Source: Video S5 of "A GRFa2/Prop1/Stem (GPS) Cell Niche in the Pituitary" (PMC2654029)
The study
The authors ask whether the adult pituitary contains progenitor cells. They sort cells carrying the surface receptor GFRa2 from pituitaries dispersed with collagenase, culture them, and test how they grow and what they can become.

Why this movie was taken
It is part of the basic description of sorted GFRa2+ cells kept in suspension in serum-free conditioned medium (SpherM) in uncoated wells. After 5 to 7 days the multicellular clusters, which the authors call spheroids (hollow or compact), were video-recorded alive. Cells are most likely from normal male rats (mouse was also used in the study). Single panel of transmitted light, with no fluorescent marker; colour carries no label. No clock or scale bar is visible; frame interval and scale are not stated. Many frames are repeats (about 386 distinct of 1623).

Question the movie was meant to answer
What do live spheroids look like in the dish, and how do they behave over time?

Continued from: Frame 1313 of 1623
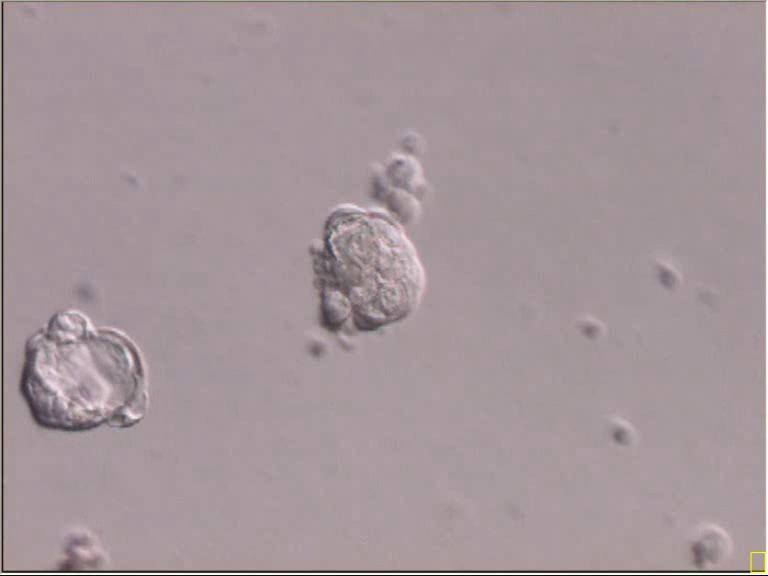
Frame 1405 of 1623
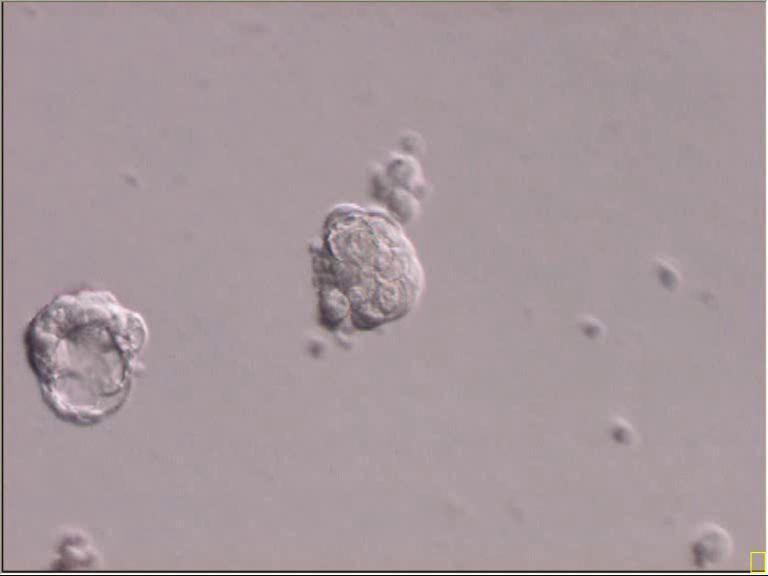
The hollow spheroid spins almost on the spot, now clearly clockwise, so the reversal seen last time is sustained and not just a by-product of tipping. The outer knob, the dome and the thick wall sweep round together by roughly 70 to 90 degrees, while the body shifts by only about a tenth of its diameter. Their shared turn again fits a firmly joined, nearly rigid body. A mild tilt accompanies it: the flank pocket merges into the outline early, and later the heaped cells arch over a paler centre.

Turning without travel needs a torque with little net thrust. Unevenly placed cilia could supply this, and a flip of the body would reverse the apparent spin, but none are resolved and local shear remains possible.

A blurred cell at the spheroid's edge stays put until the body overlaps it, probably at another depth, so it is neither carried nor attached. The compact neighbour holds position and shape.

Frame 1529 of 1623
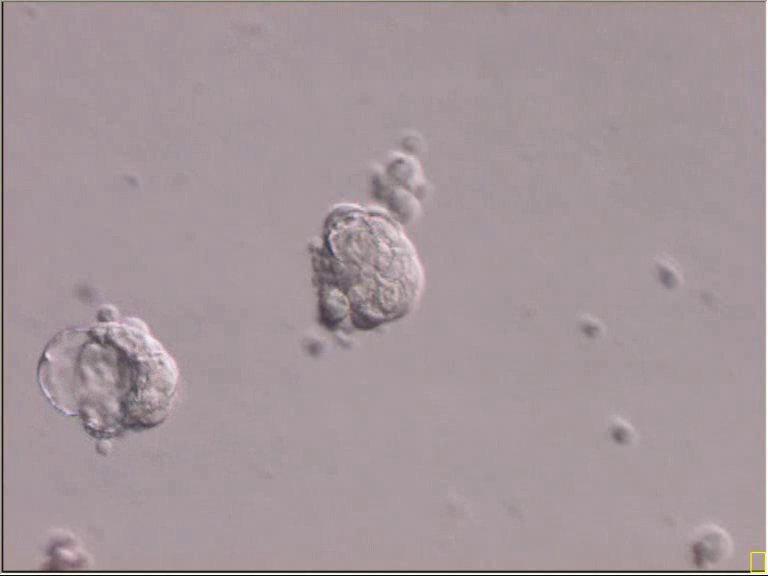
The hollow spheroid keeps spinning clockwise, so the reversed spin persists even as it starts to travel. Its thick wall, dome and a small edge cell sweep together through roughly 80 degrees. The spin is fastest at first, then slows, while the body glides about a quarter of its diameter and tilts. Tilting turns the ring of rounded cells into a thick crescent on one side and brings the thin dome into clean profile opposite. This again fits a firmly joined, lopsided body holding a fluid-filled lumen, with no need for new swelling.

The blurred cell it had overlapped is uncovered unmoved, confirming that it is independent, whereas a second small cell now in profile moves with the spheroid and is probably attached. The dark cluster drifts slightly the opposite way and the compact neighbour stays put, so a shared current is unlikely. Unevenly placed cilia remain the best guess for the drive, but none are resolved and local flow cannot be excluded.

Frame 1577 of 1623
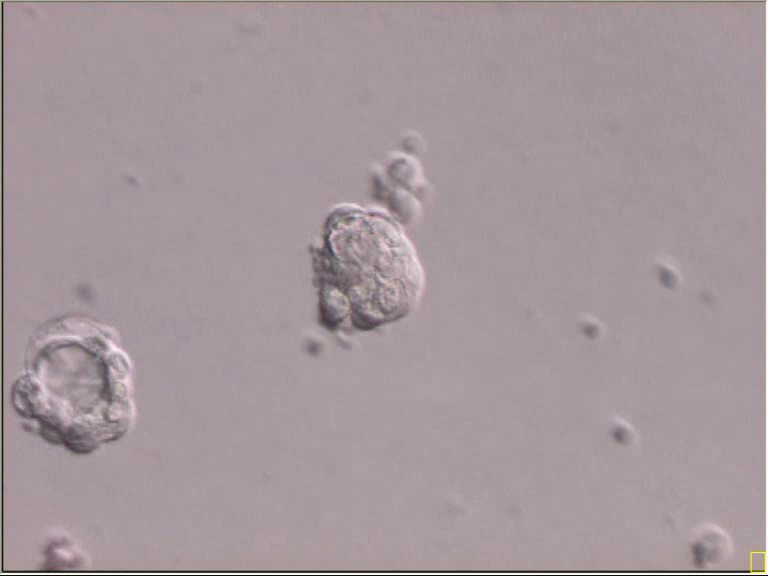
The hollow spheroid turns its open face toward us, giving the clearest support yet for a thick-walled cup capped by a thin dome. As it tips, a curved edge inside the outline widens into the mouth of a ring of rounded cells around a pale centre. The dome, foreshortened and softer than the ring, probably lies at another depth. The ring appears to frame one main cavity, which weakens my earlier suggestion of several chambers, although hidden partitions remain possible.

The clockwise spin continues, with the dome and lower edge cells swinging round together by very roughly 60 to 80 degrees. At first the spheroid turns with little travel; later it tips faster and moves about a quarter of its diameter away from its compact neighbour. That switch again fits thrust whose net direction depends on orientation, perhaps from unresolved cilia, but local flow remains possible. The independent blurred cell and the neighbour stay put, arguing against a shared current.

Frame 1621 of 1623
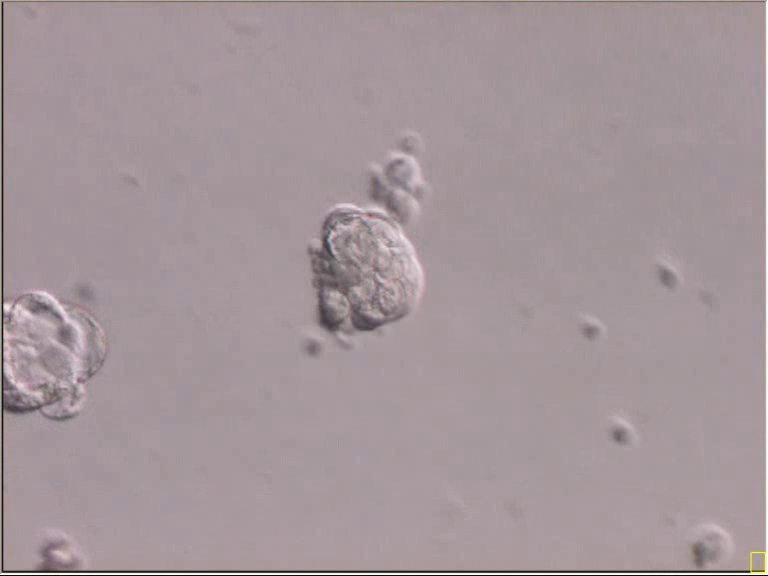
The hollow spheroid swims on as it spins clockwise, and at the end it is partly beyond the field of view, so its full outline can no longer be measured. It glides slowly, turns quickly midway, then slows again while still moving away from its compact neighbour, covering roughly 0.4 of its diameter in all. The dome swings round by very roughly 80 degrees while the cell ring stays open toward us, so this is mostly in-plane spin with a mild tilt. A thin-walled knob comes into profile beside the ring, probably turned into view rather than newly inflated.

Fine lines cross both the pale centre and the dome, consistent with borders of flattened cells. The dome has survived every turn, fitting firm adhesion around a sealed lumen. The neighbour and independent blurred cell stay put, so self-propulsion remains likeliest. Its motor, perhaps cilia, was never resolved, and the movie does not show whether spheroids arise clonally or by aggregation.

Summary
GFRa2+ pituitary cells kept in suspension hold together as multicellular spheroids of two kinds. The hollow one is lopsided: a thick wall of heaped, rounded cells forms a cup, and a thin dome, probably of flattened cells, closes a clear, probably fluid-filled lumen. The other is packed with cells.

With no frame interval given, times are frame numbers. The hollow spheroid began beside its neighbour (frame 1), rolled along its flank, had separated by 221, and moved from about 0.9 to about 2.5 of its diameters away, centre to centre, ending partly out of view (1621). It tumbled and spun throughout: mainly anticlockwise from 385 to about 1200, then clockwise from about 1240 onward. Dome, knob and attached cells turned together, so firm adhesion makes it nearly rigid. Apparent shape changes were mostly new faces: the dome kept returning intact, with no proven growth or collapse. The compact spheroid crept with its partner during contact and as the two parted, by under a fifth of a diameter in all and mostly before 385, and turned no more than a few degrees. Self-propulsion, perhaps ciliary, is likely but unproven.

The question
The movie answers partly. It clearly shows what two live spheroids look like: one hollow, with a thick cup and thin dome (frames 197, 925, 1577), and one compact, with outlines of packed cells (385, 1621). It also shows that they behave differently: the hollow one tumbles, spins and travels (1 to 1621), while the compact one stays almost still and keeps its shape.

That contrast is not fixed. Video S4 shows what looks like the same pair in contact: the hollow one circles the compact one, which turns as well. Video S4 fits its own caption, so a swap now looks unlikely. This movie does not show what drives the movement, the true speed or size, or how spheroids form and grow; I saw no division, fusion or clear shedding. One spheroid of each kind cannot tell us that all behave this way.

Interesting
First, the hollow spheroid spins even with little travel (553 to 640, 1313 to 1405), suggesting torque from outward-facing motile cilia. The same study labels beating cilia on another spheroid (Video S3), and nasal spheroids with cilia outside can spin about their own axis (PMC5364668). Confidence is moderate for self-propulsion and for cilia as its cause, but this movie resolves none: the bristly fringes near 880 and 1090 are compression artefacts. The dark cluster drifted about 0.4 diameter, mostly after 1100, and kept its direction even while the spheroid went the other way, so slow local flow also exists. High-speed imaging, acetylated tubulin and FOXJ1 staining, tracer beads and dynein inhibition would test it.

Second, its spin fades and reverses between about 1200 and 1260, while it tips. Tipping over could reverse the apparent sense of a body-fixed rotation; changed beating or flow could also do so. The reversal is fairly certain, its cause is not. Three-dimensional tracking of labelled landmarks would separate these.

Third, the wall is uneven, thick opposite thin, with outer pockets (1313, 1621). This could reflect two cell states or uneven stretching. The asymmetry is well supported, its meaning speculative. Confocal staining for GFRa2, junctions, polarity and differentiation markers, with puncture of the dome, would test it.

